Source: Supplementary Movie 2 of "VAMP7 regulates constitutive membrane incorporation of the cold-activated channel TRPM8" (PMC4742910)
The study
The authors use TIRF microscopy, with functional and behavioural tests, to investigate how the cold-activated ion channel TRPM8 is transported towards the plasma membrane.

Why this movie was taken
It is one of a set in which TRPM8 is co-expressed with another tagged protein to compare their positions and movements near the membrane. Here the partner is another TRP channel, TRPM4. Cultured HEK293 cells were transfected with TRPM8-mCherry (red) and TRPM4-GFP (green); no drug treatment is mentioned for this movie. It is a single two-colour panel. TIRF shows only fluorescence close to the glass (penetration depth 90 nm), which can be in the plasma membrane or just beneath it. Imaging was at 25 °C; the methods give 500 ms between images. The two colours were taken one after the other, 150 ms apart, so a fast structure carrying both labels would show slightly offset red and green spots. No clock is printed; playback is 5 frames per s. Scale bar 5 µm.

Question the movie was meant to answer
How do the positions and movements of TRPM4-GFP and TRPM8-mCherry near the membrane compare in the same cell?

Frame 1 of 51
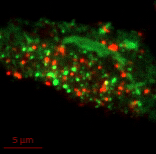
This HEK293 cell is making two related channels: TRPM8, a calcium-permeable channel opened by cold and menthol, and TRPM4, which passes monovalent cations when cytosolic calcium rises. Both are membrane proteins, made in the ER and usually carried to the surface in vesicles or tubules, so the number of working channels depends partly on this traffic. The movie asks whether the two share carriers and move alike within the roughly 90 nm next to the glass.

At the start, the cell holds the two channels largely in separate compartments. TRPM8-mCherry sits mainly in discrete puncta, plus a few larger bodies over 1 µm across that may be clustered vesicles or endosomes, with little continuous signal between them. TRPM4-GFP also fills puncta, but in addition it forms a smooth, curved band several micrometres long and a faint haze. The band could be a patch of plasma membrane pressed close to the glass or a flat ER sheet; one frame cannot decide. Most puncta carry one channel, even where they lie side by side, although a spot toward the lower cell edge carries both. Because the colours were taken 150 ms apart, some adjacent pairs could be one fast carrier, so movement must test this separation.

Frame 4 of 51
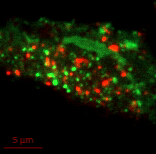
Over about 1.5 s, the TRPM8 carriers rearrange much more than the TRPM4 compartments, which supports mostly separate traffic. Below the TRPM4 band, a round TRPM8 punctum gives way within one interval to an arched structure nearly 2 µm long, which then thickens at one end. A tubule may have been pulled out along a microtubule, or several TRPM8 vesicles may have converged; 500 ms sampling cannot separate these. TRPM8 puncta near the lower edge also regroup and separate. Most bright TRPM4 puncta stay almost in place, as if tethered or docked, and the band keeps its outline, though this is too brief to tell membrane from ER.

The doubly labelled spot keeps both channels for two frames, so colour delay alone does not explain their overlap. Its TRPM4 signal then fades while TRPM8 remains. Neighbouring TRPM4 puncta stay bright, making general bleaching unlikely; the TRPM4 part probably moved deeper into the cell. I see no spreading that would indicate fusion.

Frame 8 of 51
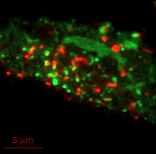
The TRPM8 carriers keep remodelling as elongated, dividing membranes, while the TRPM4 pool mostly changes in place. In about 2 s, a broad, slanted TRPM8 body in the lower half of the cell narrows and turns into a slim rod about 1.4 µm long, which slides beneath a TRPM4 punctum without taking on its label. The arch below the TRPM4 band first lengthens and becomes beaded. It then separates into a thin arch and a smaller piece, which comes to overlap a nearly stationary TRPM4 punctum. This favours a deformable tubule pulled by motors and perhaps cut by fission, although separating neighbours could look similar. A thin TRPM8 streak also appears at the far end of the cell in the last frame, either a tubule or a vesicle blurred by speed.

One TRPM4 punctum near the upper cell edge brightens over successive frames with little sideways movement, probably nearing the membrane or gaining cargo. A stationary spot left of centre carries both labels throughout, so the separation is not absolute: the two channels may share a compartment there, or lie in neighbouring vesicles too close to resolve.

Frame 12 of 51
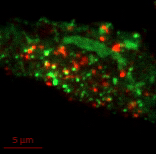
TRPM8 carriers now shorten and dim, so their elongated shapes are short-lived. Over 2 s, the arch contracts into a compact body about 1.1 µm long, then becomes a dim patch of similar size, while the smaller piece that had split from it stays bright beside a TRPM4 punctum. The rod in the lower half of the cell also shortens to under 1 µm and fades. Tension from motors probably relaxed and the membranes moved deeper. Near the lower cell edge, a TRPM8 body almost vanishes, returns at full strength for one frame and is lost again, which also suits movement in depth. Fusion is less likely, as none of these losses sends signal outward. Elsewhere, a thin TRPM8 streak nearly 2 µm long forms where there were small puncta. The earlier streak at the far end was gone by the next frame, which favours a fast carrier.

TRPM4 mostly stays put while TRPM8 visits and leaves. TRPM8 joins a TRPM4 punctum near the cell's middle and overlaps it for two frames; near the upper edge, TRPM8 departs from another that remains. These could be brief contacts rather than shared cargo. The TRPM4 band keeps its shape and gains no visible TRPM8.

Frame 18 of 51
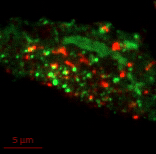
TRPM8 membrane now moves past and away from TRPM4 puncta that hold their positions, the clearest sign so far of separate carriers. Near the cell's middle, TRPM8 overlaps a TRPM4 punctum for two frames, then draws out as a curved tubule about 1.5 µm long with one end still at the punctum. TRPM4 does not visibly follow it, so the two compartments probably made contact without mixing, although brief cargo sorting is possible.

A TRPM8 punctum above the TRPM4 band waits almost still, then runs toward the upper cell edge. It covers about 0.8 µm in one interval and 1.1 µm in the next (up to roughly 2.2 µm/s), then disappears. This suits a carrier gripping a microtubule and then leaving the evanescent field. No TRPM4 signal travels with it, ahead or behind, as a carrier holding both labels should show. A TRPM8 body brightens again at the dimmed rod's position, supporting sinking over fusion if it is the same structure.

Beneath the band, a TRPM4 punctum brightens in place, again probably approaching the membrane or gaining channels. The band itself keeps its outline.

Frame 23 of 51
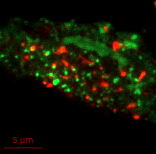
TRPM8 carriers keep moving through a TRPM4 population that mostly stays in place, and one carrier now seems to stop at a TRPM4 compartment. At the far end of the cell, a dim TRPM8 streak brightens into a rod about 1.5 µm long. It moves inward by roughly 0.7 µm in the first interval, slows, and is nearly still for the last three frames. Its inner end then tapers against a TRPM4 punctum that became distinct soon after the rod arrived. A motor-driven tubule probably met a tether or an obstacle; cargo exchange is possible, but the labels stay largely apart and chance contact is not excluded.

Near the cell's middle, the TRPM8 tubule lets go of its TRPM4 punctum and shortens into a rod lying apart from it. Some TRPM8 still overlaps the punctum afterwards, so a fragment may have been left behind, but TRPM4 stays where it was.

Near the tail of the TRPM4 band, another TRPM8 punctum smears and fades within two intervals while nearby TRPM4 puncta remain. It probably left along a microtubule or sank; a dim smear cannot exclude fusion.

A TRPM4 punctum near the upper edge dims and then recovers in place, probably a small movement in depth. The band holds its outline, still without visible TRPM8.

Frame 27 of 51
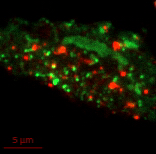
The TRPM8 rod that had stopped at the far end now leaves, while its TRPM4 neighbour stays and drifts the other way. The rod shortens to a punctum within 1 s and then fades almost completely, so that stop was brief. The TRPM4 punctum moves outward by about 0.8 µm, across the place the rod held, and is still moving after TRPM8 has gone. The rod therefore did not simply tow it; the two may have used the same microtubule in opposite directions, or moved independently.

In the lower half of the cell, a large TRPM8 body moves about 1.3 µm, fastest at first, then slows beside a TRPM4 punctum. It brightens without spreading, so it probably came nearer the membrane or gained vesicles rather than fused. A TRPM8 punctum at the far end also brightens abruptly.

In the upper left, a doubly labelled spot becomes mainly TRPM8 as TRPM8 shifts slightly off TRPM4 puncta that keep their positions. This looks more like two overlapping compartments separating than cargo being sorted within one. The TRPM4 band keeps its outline.

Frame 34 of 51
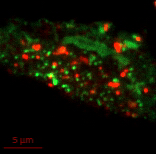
A lasting contact now forms without visible mixing: the large TRPM8 body that had stopped in the lower half of the cell stays against its TRPM4 punctum for all 3.5 s. It flattens into a bar about 1.6 µm long while TRPM4 remains a separate cap on one side. A shared tether or crowding could hold them, but neither is shown.

Near the cell's middle, a short TRPM8 rod touches another TRPM4 punctum, then shortens and moves off within about 1 s. Left of centre, a doubly labelled spot resolves into adjoining TRPM8 and TRPM4 puncta, favouring neighbouring vesicles or sorting, though a spot near the lower edge stays mixed. In the last frame, a TRPM8 body at the tail of the band sends a short arm toward a TRPM4 punctum.

TRPM4 is not wholly static: below the band, a bright punctum shifts slightly, then dims into small spots, probably by fission or sinking. TRPM8 meanwhile brightens at two upper-edge sites and fades near the lower edge, suggesting movement in depth. The band keeps its outline.

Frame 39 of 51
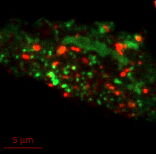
The lasting TRPM8-TRPM4 contact ends because the TRPM8 carrier leaves its partner. Over about 1 s the TRPM8 bar in the lower half of the cell slides roughly 0.7 µm away from the cap, thins, becomes beaded and dims, and by 1.5 s it has nearly vanished. The TRPM4 cap stays throughout and only later elongates, so any tether was reversible and the two membranes had probably not merged. The carrier probably sank or broke up, as no spreading suggests fusion. A beaded TRPM8 structure then reappears nearby, apart from TRPM4; it may be the same membrane returning.

Below the TRPM4 band, a TRPM8 rod about 1.2 µm long appears within one interval at the end of a dim TRPM8 patch that shrinks at the same time. The rod turns and moves off by roughly 0.7 µm in 1 s, consistent with a tubule budding from the patch, though arrival from deeper is possible. At the tail of the band, a short TRPM8 arm keeps its tip against a TRPM4 punctum throughout, another contact without visible mixing.

At one upper-edge site TRPM8 dims and fragments while neighbouring TRPM4 remains; at the other it stays bright. Separation is still incomplete: a TRPM4 punctum near the cell's middle becomes doubly labelled, through shared cargo or overlap. The band keeps its outline but is becoming uneven.

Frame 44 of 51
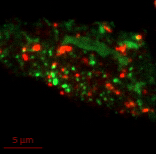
TRPM8 compartments now join one another rather than TRPM4. The TRPM8 rod below the band meets the larger TRPM8 body beside it within one interval, making a continuous structure about 2.6 µm long that shortens to about 2 µm over the next 2 s. Near the lower edge, two TRPM8 bodies likewise link into a bar and then compact. This suits homotypic fusion of carriers or endosomes, although tight clustering would look the same. The TRPM4 band just above gains no visible TRPM8.

TRPM4 reorganises locally: a loose cluster below the band condenses into one bright punctum while the dim TRPM8 patch beside it stays separate. The punctum near the cell's middle that had become doubly labelled loses its TRPM8 signal within about 1 s, favouring passing overlap over stable shared cargo.

At the far end, a TRPM8 punctum dims in place, probably sinking. Nearby, another appears and, if the same carrier, moves about 1.4 µm in one interval (nearly 3 µm/s), fast enough for microtubule transport.

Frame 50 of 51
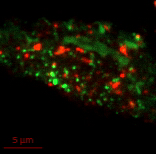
A TRPM8 compartment now pulls out a tubule and divides. The joined body below the TRPM4 band extends an arm, which thins to a beaded neck and has parted by 1.5 s, leaving a rod about 1.2 µm long, close to the length of the rod that joined. Motors probably stretched the membrane until it was cut. This weakens my suggestion of stable homotypic fusion there: the join may have been brief, or fusion was followed by fission. The rod slows against the band's edge, yet neither label visibly enters the other's territory. The band keeps its place, but one end is now clearly brighter than the rest.

The condensed TRPM4 punctum below the band breaks into smaller spots within one interval, so that clustering was short-lived. The dim TRPM8 patch beside it later lengthens and touches what remains. In the lower half of the cell, a TRPM8 body compacts, shifts about 0.6 µm and settles against a TRPM4 punctum that stays as a cap, repeating the earlier contact without visible mixing. Another TRPM4 punctum brightens abruptly beside this body and moves off by about 0.4 µm in the next interval, so TRPM4 is not all stationary.

The TRPM8 carrier that seemed to jump at the far end travels another 1.0 µm the same way in the first interval (about 2 µm/s), then slows at the edge of the field. Two successive long steps in one direction suit microtubule transport.

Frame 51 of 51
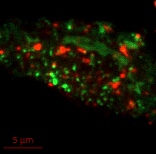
Over this last 0.5 s the TRPM8 carriers mostly change depth and shape, while the larger compartments of both channels hold. TRPM8 puncta dim at the left and near the lower edge, and one beside a central TRPM4 punctum weakens into a faint patch while TRPM4 stays. They probably sank or moved off; fusion is possible, but one interval cannot show it. The dim TRPM8 patch below the band shortens and draws back from the TRPM4 beside it.

The rod against the band now overlaps TRPM4 at its tip. The TRPM4 there is a small spot, so this may be superposition with a neighbouring punctum rather than exchange with the band. The lower TRPM4 cap remains distinct from its TRPM8 body.

Across the 25 s, TRPM8 travels in mobile, deforming carriers and TRPM4 sits mostly in steadier puncta and a band that persists but dims and grows uneven. Contacts range from under 1 s to several seconds, and few spots stay doubly labelled. Mostly separate traffic fits best; whether the band is plasma membrane or ER remains open.

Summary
This HEK293 cell makes two membrane channels that must be carried to the surface, and it holds them largely in separate compartments near the glass. TRPM8 occupies mobile, deforming membranes. From 0.5 to 5.5 s one TRPM8 compartment stretches into an arch, divides, contracts and fades, probably by moving deeper. Others make steps of about 2–3 µm/s (around 7 s and 21–22 s), which suits microtubule motors, although microtubules are not labelled. TRPM4 lies mainly in steadier puncta and a long band. After 10 s about three quarters of the brightest TRPM4 puncta outside the band still have a punctum in the same place, against about one third for TRPM8. TRPM8 touches TRPM4 compartments for under 1 s to several seconds: a far-end rod at about 10–12 s, and a large body at about 12.5–17 s that has gone by 18 s. From 19.5 to 23 s a TRPM8 rod joins a larger TRPM8 body and a rod of similar length then parts from it. TRPM4 also changes, as puncta brighten, condense, fragment or occasionally move. The band keeps its position but dims by about 40%, in step with the TRPM4 signal elsewhere, and grows uneven. When TRPM8 spots vanished, no signal spread around them. That argues against collapse-and-spread fusion at this frame rate, but not against vesicles that fuse without dispersing, as proposed for TRPM8 earlier (PMC2952625).

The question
The movie answers it fairly well for this cell. Only 10–20% of TRPM8 puncta have a TRPM4 punctum within about 0.25 µm, the range depending on correction for signal crossing between channels; about 11% is expected by chance. Measured the same way, companion movies give 60–73% for TRPM8 in both colours and 83–89% for TRPM8 with LAMP1, so the method can detect shared carriers. No TRPM4 travels with two of the fastest isolated TRPM8 carriers, so the 150 ms colour delay does not explain the separation. TRPM8 carriers elongate and leave while TRPM4 puncta hold position, so mostly separate carriers fit best. Separation is incomplete: one spot left of centre keeps TRPM8 and TRPM4 within about half a micrometre for all 25 s, as shared cargo or lasting neighbours. One cell cannot say how general this is, and movement within 90 nm of the glass does not show delivery into the plasma membrane.

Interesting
First, TRPM8 bodies lie beside the same TRPM4 punctum in the lower half of the cell three times, at about 2–4.5 s, 12.5–17 s and 23–25 s. This could be a tethering or sorting site. In other work TRPM8 particles linger 2–8 s in small near-membrane domains (PMC2952625), which would fit the longer stay. Confidence is moderate for repeated contact, low for a specific site; test against randomised positions, with simultaneous two-colour imaging and super-resolution.

Second, small TRPM8 puncta left of the band give way to a compact body about 1 µm across, whose local signal roughly doubles by about 16 s and persists to the end. TRPM8 may be gathering into a late endosomal compartment; the LAMP1 companion movie makes this plausible, but no marker is present here. Confidence is moderate for accumulation, low for identity; test with LAMP1 and Rab11 markers and photoactivated TRPM8.

Third, the TRPM4 band contains little TRPM8 and becomes uneven. It could be ER, or plasma membrane lifting from the glass; bleaching probably explains much of the dimming but not the unevenness. Confidence is low; test with ER and membrane markers, surface labelling and FRAP.

